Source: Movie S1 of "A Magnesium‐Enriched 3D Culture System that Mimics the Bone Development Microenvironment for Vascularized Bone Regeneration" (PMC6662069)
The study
The authors culture rat bone marrow stem cells (BMSCs) with extra magnesium, in dishes and in alginate spheroids, and test how magnesium and the magnesium transporter MagT1 relate to bone formation.

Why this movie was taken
It is one of a pair filming intracellular magnesium when Mg2+ is added, in control BMSCs and in BMSCs with MagT1 disrupted by CRISPR/Cas9. This file should be the control. Cells were loaded with the Mg2+-sensitive dye Mg-Fura-2 for 30 min, washed in saline, left another 30 min and filmed by confocal microscopy. Fluorescence is shown in false colour, apparently from purple/blue (low) through green and yellow to red (high); there is no colour key. Single panel. The printed clock runs from 0 to 1 min 59.41 s over 93 frames, about 1.3 s apart (the methods say 1 s). The moment of addition, the Mg2+ dose and the scale are not given.

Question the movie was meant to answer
Does the intracellular dye signal change when Mg2+ is added to these cells, and if so when, where and in which cells?

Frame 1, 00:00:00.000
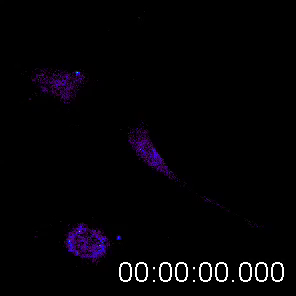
These bone marrow stem cells are at or near resting Mg2+, with dye signal at the low end of the scale in all three. One cell is spread and angular, one is spindle-shaped with a long thin process, and one is compact, with a stronger rim around a dimmer interior, possibly a nucleus surrounded by dye-filled cytoplasm. The small brighter spots, such as the one at the spread cell's edge, may be dye concentrated in vesicles or organelles; the spot beside the compact cell could be debris.

In mammalian cells generally, most Mg2+ is bound to ATP, ribosomes and other ligands, leaving roughly 0.5–1 mM free. The negative membrane potential favours entry through routes such as TRPM7 channels, and Na+-dependent extrusion opposes it. MagT1 is proposed to aid uptake, though it also serves ER glycosylation.

Added Mg2+ steepens the inward gradient, testing whether entry outruns buffering and extrusion. Mg-Fura-2 reports free Mg2+, but also binds Ca2+ at high levels, and brightness in a single-intensity image also depends on dye loading and cell thickness. Differences between cells therefore need not mean different Mg2+; each cell's change from its own baseline matters more. This frame alone cannot show whether Mg2+ has been added.

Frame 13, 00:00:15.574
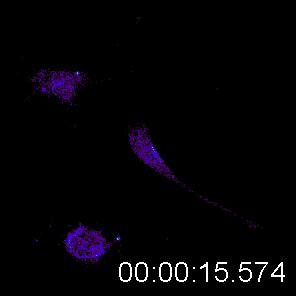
All three stem cells stay at the low end of the dye scale for these 15 s, but they do not hold perfectly still: each creeps upward by more than its frame-to-frame flicker, most in the spread cell and least in the compact one. There is no step, and no front moves along the spindle cell's process. So abrupt Mg2+ entry is not evident, though slow entry is not excluded. Continued conversion of the loaded dye to its Mg2+-sensitive form inside the cell, or a small settling of focus, would probably give the same gentle slope. The absence of any fall argues against marked dye loss or bleaching, so this stretch serves as a sloping baseline against which a sudden change could be judged.

The bright spot on the spread cell's edge stays in place, as expected of a dye-rich compartment or a particle stuck to the membrane. The compact cell's ring and dimmer centre flicker from frame to frame but persist across the interval with unchanged contrast, which fits organelle-rich cytoplasm around a nucleus, although no nuclear marker confirms it.

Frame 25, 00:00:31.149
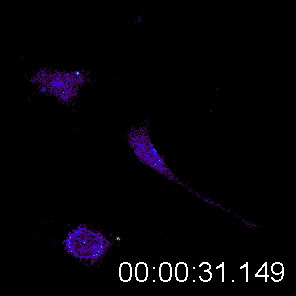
The three stem cells are still near the low end of the dye scale at 31 s, with the slow upward creep continuing and no abrupt entry of Mg2+ evident. Since the start the spread cell has gained most in proportion and the compact cell least, but each slope is gentle and none of the bodies makes a sudden step. The spindle cell's process stays faint and patchy, with no front moving along it. Either Mg2+ has not yet arrived and the dye is still settling, or a small entry is being held down by buffering and extrusion.

What persists is each cell's internal pattern. The spindle cell keeps a stronger patch along one flank of its body, probably where cytoplasm is thicker or dye-holding organelles such as mitochondria or ER cluster. The compact cell's stronger ring stays in the same place around a dimmer centre, with a much fainter fringe outside it. The ring therefore looks structural, perhaps organelles around a nucleus, though the interior still carries signal and no nuclear marker confirms this.

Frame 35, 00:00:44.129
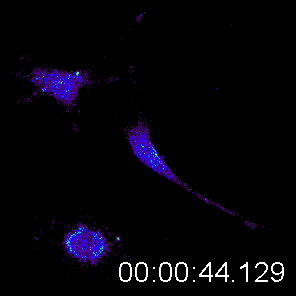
The three stem cells now show their first abrupt rise in dye signal, consistent with Mg2+ entering faster than buffering and extrusion can remove it. After the slow creep, all begin climbing between about 36 and 38 s, within about a frame of one another; they pause together at about 40–43 s, then climb again by 44–45 s. Shared timing suggests a stimulus arriving through the bath, probably the added Mg2+, rather than a signal passed between cells.

Each body brightens throughout with no visible front, the compact cell's ring and centre by similar amounts. Fine processes on the spread cell and a sparse fringe around the compact one appear too fast for growth. They were probably there already, below detection, so the compact body is perhaps the thick centre of a flatter cell.

Shared steps could also come from focus or fluid disturbance at addition: the small spot beside the compact cell starts brightening at about the same time. Mg-Fura-2 also gains brightness with Mg2+ only at suitable excitation; it is insensitive at 350 nm and dims at 382 nm (PMC10717136). The wavelength is not given here. Ca2+ remains possible, and MagT1's role cannot be judged from these cells alone.

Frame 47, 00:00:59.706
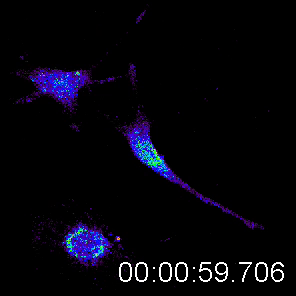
The stem cells finish their shared rise and begin to differ. The compact and spread cells climb until about 52–54 s and then hold steady, as expected if Mg2+ entry comes into balance with buffering and extrusion. The spindle cell gains more: the stronger signal on its flank spreads across the lower half of its body, towards the process, slows at about 53–58 s and is edging up again at 59 s. The compact cell brightens in both ring and centre, so its ring is not a special site of gain. The faint fringe around it becomes clearer, probably thin cytoplasm crossing the detection threshold. These differences could reflect transport capacity, but also dye load or cell thickness.

The spindle cell's process becomes nearly continuous by about 52–54 s, then changes little. All along its length the rise is half complete at about 45–49 s, with no ordered front from the body, which suggests Mg2+ enters locally across its membrane; its high surface-to-volume ratio would help. Fast diffusion could look similar at this frame rate.

A rise in steps over some 16 s, then held, fits Mg2+ loading better than a brief Ca2+ spike, but does not exclude sustained Ca2+, slow focus drift or a change in dye signal unrelated to Mg2+.

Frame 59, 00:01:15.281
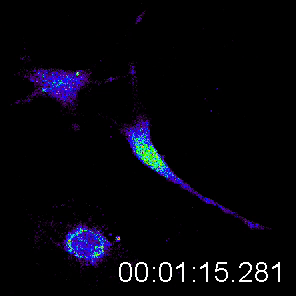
The three stem cells now part ways: only the spindle cell clearly keeps accumulating dye signal. In it, the strong zone fills most of the mid-body by about 70 s and gains more slowly after that, so entry probably still exceeds buffering and extrusion, by a shrinking margin. Its process gains only slightly; a brighter point midway recurs in one place, probably a thicker segment or an organelle rather than a travelling signal.

The spread cell dims slightly, by a few per cent on the display scale, and the compact cell has no further net rise. Both may be near a new balance, with Na+-dependent extrusion or binding to ATP offsetting entry, though bleaching could produce a small fall or hide a small gain. The compact cell's ring keeps the same contrast with its centre as at 59 s. Ring and interior holding level together fits a fixed arrangement of dye-filled cytoplasm rather than Mg2+ gathering in one compartment.

The divergence argues against uniform dye or illumination change, but an upward focus drift could favour a thick cell over a flat one.

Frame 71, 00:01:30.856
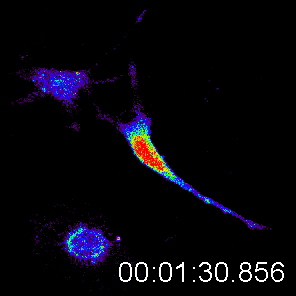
The spindle cell, after slowing, enters a second and steeper phase of dye-signal rise. Little changes until about 78 s; its mid-body then climbs quickly between 80 and 86 s and sits near the top of the scale by 91 s, where saturation may hide further gain.

The spread and compact cells stay level, so a fresh bath-wide rise in Mg2+ or a change in illumination is unlikely to explain this alone. The spindle cell could have greater net entry, or be freeing Mg2+ from mitochondria or ATP. Bulk uptake seems slow for such a jump: in H9c2 cardiac myoblasts, 92.5 mM external Mg2+ raised free Mg2+ only from about 1.0 to 1.6 mM in 30 min (PMC10717136). A large Ca2+ rise or a leaky membrane therefore deserves equal weight, though the signal shows no sudden dye loss.

The change moves outward from the body. The root of the long process brightens from about 80–82 s, its middle at about 84 s and the far stretch at about 87–90 s, with little change yet at the tip. The upper end and the root of a side branch facing the spread cell also begin to brighten. This fits spread from the body better than the earlier even rise did, whether by diffusion or by a wave renewed along the way.

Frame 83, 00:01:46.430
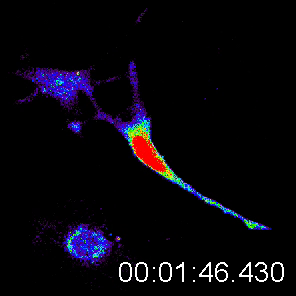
The spindle stem cell's dye-signal rise now reaches its ends, continuing outward from the body. Its mid-body becomes almost uniformly saturated by about 99–101 s, so further gain there is hidden. In the long process a front crosses the tip: the near part of the tip brightens at about 96 s and its extreme end by 99 s, last of all. The tip was already brighter than the segment behind it before this phase, so its high final level probably reflects thickness or dye content and does not count against spread from the body. Diffusion of an ion or a renewed Ca2+ wave could both do this.

A faint side branch of the spindle cell follows the same order. Its root is already visible at 91 s; the stretch reaching the spread cell fills at about 99–103 s, too fast for growth, so it probably existed already. A small patch beneath the spread cell then brightens abruptly at about 103–105 s, perhaps another end of the same branch. Focus moving toward the substrate explains this sequence poorly.

The spread cell brightens clearly at the corner where the branch meets it, while the rest of its body changes little. That could be the branch ending on or under the cell, or limited ion transfer; bone marrow stem cells can couple by gap junctions (PMC7487424). The compact cell shows no clear net rise.

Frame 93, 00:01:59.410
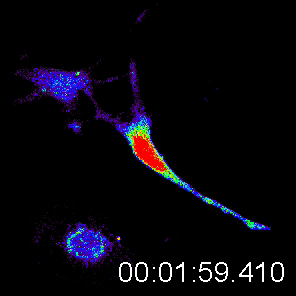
The spindle stem cell has stopped gaining dye signal and is starting to give a little back, so removal of the ion, or bleaching, now probably matches or slightly exceeds entry. The saturated zone of its mid-body shrinks slightly from its peak. The upper end and the process body dim by a few per cent, the upper branch by about a tenth, and the thin link and the patch beneath the spread cell by about a quarter. The tip barely changes. Thin parts losing most fits their high surface-to-volume ratio, though near the detection limit a small fall also looks larger.

The spread cell does not dim: it ends slightly above its level before the link filled, most at the corner beside it. The small gain could be overlap with the branch or slight transfer, and the dimming link does not decide between them. The compact cell keeps its ring and its level.

No cell returns to baseline, as a brief Ca2+ spike would predict, although sustained Ca2+ remains possible. Overall, these cells respond together from about 36–38 s, but only one shows the large second rise, which travels from its body to its ends. The shared step is consistent with Mg2+ uptake, but three cells, an unmarked addition and no calibration cannot establish its size or MagT1's part.

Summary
Bone marrow stem cells keep most Mg2+ bound to ATP and ribosomes. In mammalian cells generally, entry through channels and transporters is balanced by buffering and Na+-dependent extrusion, and Mg-Fura-2 reports the free remainder. Here three cells creep slowly upward until about 36 s, without a step. All then brighten together from about 36–38 s, pausing at 40–43 s, as expected if Mg2+ reaches them through the bath and entry outruns removal. The compact and spread cells level off by about 52–54 s and stay above baseline, probably near a new balance. The spindle cell alone keeps rising, slows around 70–78 s, then climbs steeply from about 79–80 s. This second rise spreads outward from its body, reaching the process tip last at 96–99 s, the branch touching the spread cell at 99–103 s and a small patch just after. From about 106 s it dims slightly, most in the thin link. No cell returns to baseline, which fits sustained loading better than a brief Ca2+ spike, although sustained Ca2+ remains possible.

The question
Partly answered. The dye signal does rise: compare 31 s with 59 s for the shared step in all three cell bodies, then 75, 91 and 106 s for the spindle cell's much larger second rise. The shared rise occurs throughout each body, including both ring and centre of the compact cell; the second starts in the spindle cell's mid-body and moves to its ends. What is not shown is that added Mg2+ caused it. The addition is unmarked, there is no saline-addition control or calibration, the excitation wavelength that sets the dye's direction of change is not given, and Ca2+, focus and dye load remain alternatives. In the partner film, presumably the MagT1-disrupted cells, three cells creep upward early too but show neither the shared step nor a second rise. That agrees with the authors' reading, but with three cells each and unmarked additions it is weak evidence about MagT1.

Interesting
1. Only the spindle cell shows a second rise. It could have more entry routes, weaker extrusion, internal Mg2+ release, a Ca2+ response or a leaky membrane. Its speed is unlike the slow loading of H9c2 cells, where 92.5 mM Mg2+ took 30 min to raise free Mg2+ by about 0.6 mM (PMC10717136). The difference is clear, the cause unknown. Test with ratiometric imaging alongside a separate Ca2+ dye, a viability dye, and TRPM7 or Na+-exchange inhibitors in many cells.

2. The second rise travels. It starts in the mid-body at about 79 s, crosses the long process to its tip by 99 s, and fills the branch to the spread cell by 103 s, where the spread cell's touching corner brightens. Diffusion, a Ca2+ wave or, at the contact, overlap or gap-junction transfer could explain it; the order is clear, the carrier is not. Test with faster imaging of Mg2+ and Ca2+, a gap-junction blocker and a membrane dye to separate overlap from contact.

3. The small spot beside the compact cell is steady until about 36 s, then brightens over the same seconds as the cells and afterwards fluctuates. It could be a dye-filled vesicle or fragment sensing bath Mg2+, or focus change acting on debris. If debris, it cautions against reading all of the shared step as uptake; low confidence. Test with a membrane dye, z-stacks and Mg2+-insensitive beads.

